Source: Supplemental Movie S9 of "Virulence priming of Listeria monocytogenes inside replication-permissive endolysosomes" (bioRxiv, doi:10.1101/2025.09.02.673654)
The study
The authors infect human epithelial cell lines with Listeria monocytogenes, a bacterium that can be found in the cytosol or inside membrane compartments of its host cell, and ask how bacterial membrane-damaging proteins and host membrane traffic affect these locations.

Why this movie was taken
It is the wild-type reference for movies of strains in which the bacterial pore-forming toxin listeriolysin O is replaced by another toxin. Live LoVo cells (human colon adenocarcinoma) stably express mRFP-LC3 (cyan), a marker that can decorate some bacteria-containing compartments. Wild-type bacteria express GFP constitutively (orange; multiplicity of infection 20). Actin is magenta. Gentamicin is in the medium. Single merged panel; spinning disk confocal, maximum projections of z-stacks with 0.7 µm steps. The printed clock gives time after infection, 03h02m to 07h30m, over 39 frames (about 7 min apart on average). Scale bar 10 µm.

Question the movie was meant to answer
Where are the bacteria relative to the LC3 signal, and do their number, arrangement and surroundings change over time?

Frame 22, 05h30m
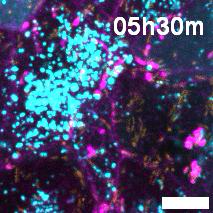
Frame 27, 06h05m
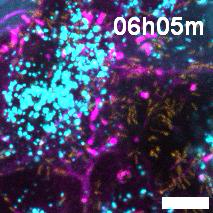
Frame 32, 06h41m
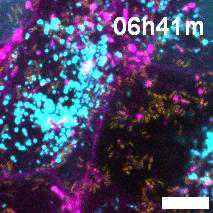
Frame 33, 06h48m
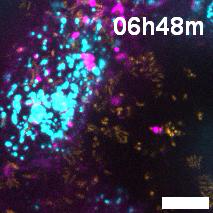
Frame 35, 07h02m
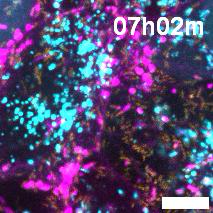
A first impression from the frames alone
Bare rods stack side by side into ladders and curved bands that move as groups. Seen: rods lie parallel across files or bands at 05h23m-05h37m, 06h20m-06h34m and 07h23m-07h30m, and groups change place or angle between frames. Established: Listeria divides along its length, so simple division favours end-to-end pairs; lateral stacking needs folding, sliding, adhesion or confinement. The notes invoke retained daughters and flow but do not explain why the order is lateral. Inference: with little actin, sister rods may fold together after hinging, as the V-shaped pair at 03h45m hints, and then form cohesive packs.

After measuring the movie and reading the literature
Bacterial ladders may be repeat images of drifting rods
Rows of parallel Listeria are visible in this movie, but they cannot be followed as packs and are more likely single drifting bacteria recorded several times as the microscope steps through focus; one pair in another movie does appear to hinge and end side by side.

The test that would settle this, looking at single focal slices, cannot be run on a projected movie. What follows is therefore an inference about cause.

Bacteria in one cell, on the right of the field, appear as parallel files and curved bands at frames 21-25, 27-32 and 38-39. That much is seen. Neither the identity of each rung as a separate bacterium nor movement of a band as a unit is shown.

The movie merges slices 0.7 um apart, taken in turn, by maximum intensity. A rod drifting sideways would leave one image per slice at the same angle: a ladder. A simulation shows that this can happen. In seven hand-placed profiles, 13 of 17 gaps were 0.9 um or more, against 0.4-0.66 um in a true pair in Movie S8. Four of 17 gaps were as narrow as that pair, and real pairs closer than 0.6 um would be poorly resolved here. Two of five profiles with three or more maxima were clearly single-humped, as one object crossing focus would be; one was clearly not.

Six ladders were then searched for in neighbouring frames. Only 1 of 6 matched the next frame better than distant frames, as chance would give. The S8 pair, at the same pixel size, was found in 3 of 3 frames. This speaks against lasting packs, but not against packs that break up within 7 min.

Other clues are weaker. LC3 bead strings and clustered actin blobs are visible in frame 21 of the same cell, but a test found such strings no more specific here than elsewhere. Angle statistics over all rods showed no excess of parallel neighbours, with a detector too weak to rely on. Four late frames look like another focal range.

The ladder look is clear in S11 and brief in S10 after vacuole rupture, two of five movies opened. The same laboratory described free bacteria as moving very fast compared with those in vacuoles (PMC7580998). I put repeat imaging at about 60%.

One step of the first reader's idea is seen elsewhere: in one S8 event, two joined rods bend, hinge and end side by side through frame 43. Daughters sliding together is known in E. coli on agar (PMC2818839). It does not establish packs. Fig 3, the figure for this experiment, stops at 04h13m for this movie, and keyword searches of text and supplement found no comment on lateral order.

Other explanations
A. Sister rods really lying side by side after division, short files (about 20% as the main cause; likely some contribution). For: 1 event in S8, two joined rods bent at frame 35, straight at 36, hinged at 37, gently bent at 38, parallel and offset at 39, together through 43; 4 of 17 S9 gaps are that narrow. Against: 13 of 17 gaps are wider. Identity across 7-min steps is inferred.

B. Cohesive multi-rod packs that move together (about 10%). For: visual impression; frame 25 matched the next frame best (1 of 6). Against: 5 of 6 did not. Packs rearranging within 7 min are not excluded.

C. Different rods at different depths overlaid by projection (about 10% as main cause; probably adds to crowded frames). For: thick, full cell; angle statistics show no overall excess of parallel neighbours (weak test). Against: regular files of equal rods would need coincidence.

D. Compression pattern (unlikely). Rungs occur at many angles, although block patterns are visible in close-ups.

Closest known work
Nearest opened: PMC7580998 (passages), same group, LoVo cells, spinning disk z-stacks shown as maximum projections, and the statement that cytosolic bacteria move very fast compared with those in eSLAPs. It supplies the system and the motion; the passages read do not discuss ladders.
PMC2818839 (passages): E. coli daughters slide side by side on agar in over 90% of cases, rarely on a softer gel and not in liquid. Same geometry as the S8 pair; different bacterium and no host cell.
PMC6686043 (passages): Listeria shape and division; nothing on lateral pairing in what was read.
PMC5499208 (abstract only): maximum projection can create misleading artefacts, in general.
PMC5856753 (abstract only): adhesion-driven daughter rearrangement in E. coli and Pseudomonas.
Palisade and V-form Listeria: textbook knowledge, recalled only.
Left as new: at most one Listeria pair seen hinging to side by side inside a host cell (S8), not a new kind of behaviour.

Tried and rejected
Rod-angle statistics: no excess, but the detector merges rungs; inconclusive. Collinear LC3 triples: counted against the bead strings being special to this cell. First pack-matching test: its S8 control used frames without the pair and its LC3 comparison showed no persistence either, so it was replaced by a fairer one. S8 frame-39 faint groups: profiles showed no multi-rung pattern, so they are no longer counted as a repeat. Actin blob counts: variable, but not decisive. Bacterial number over time: unusable because of apparent focus shifts.

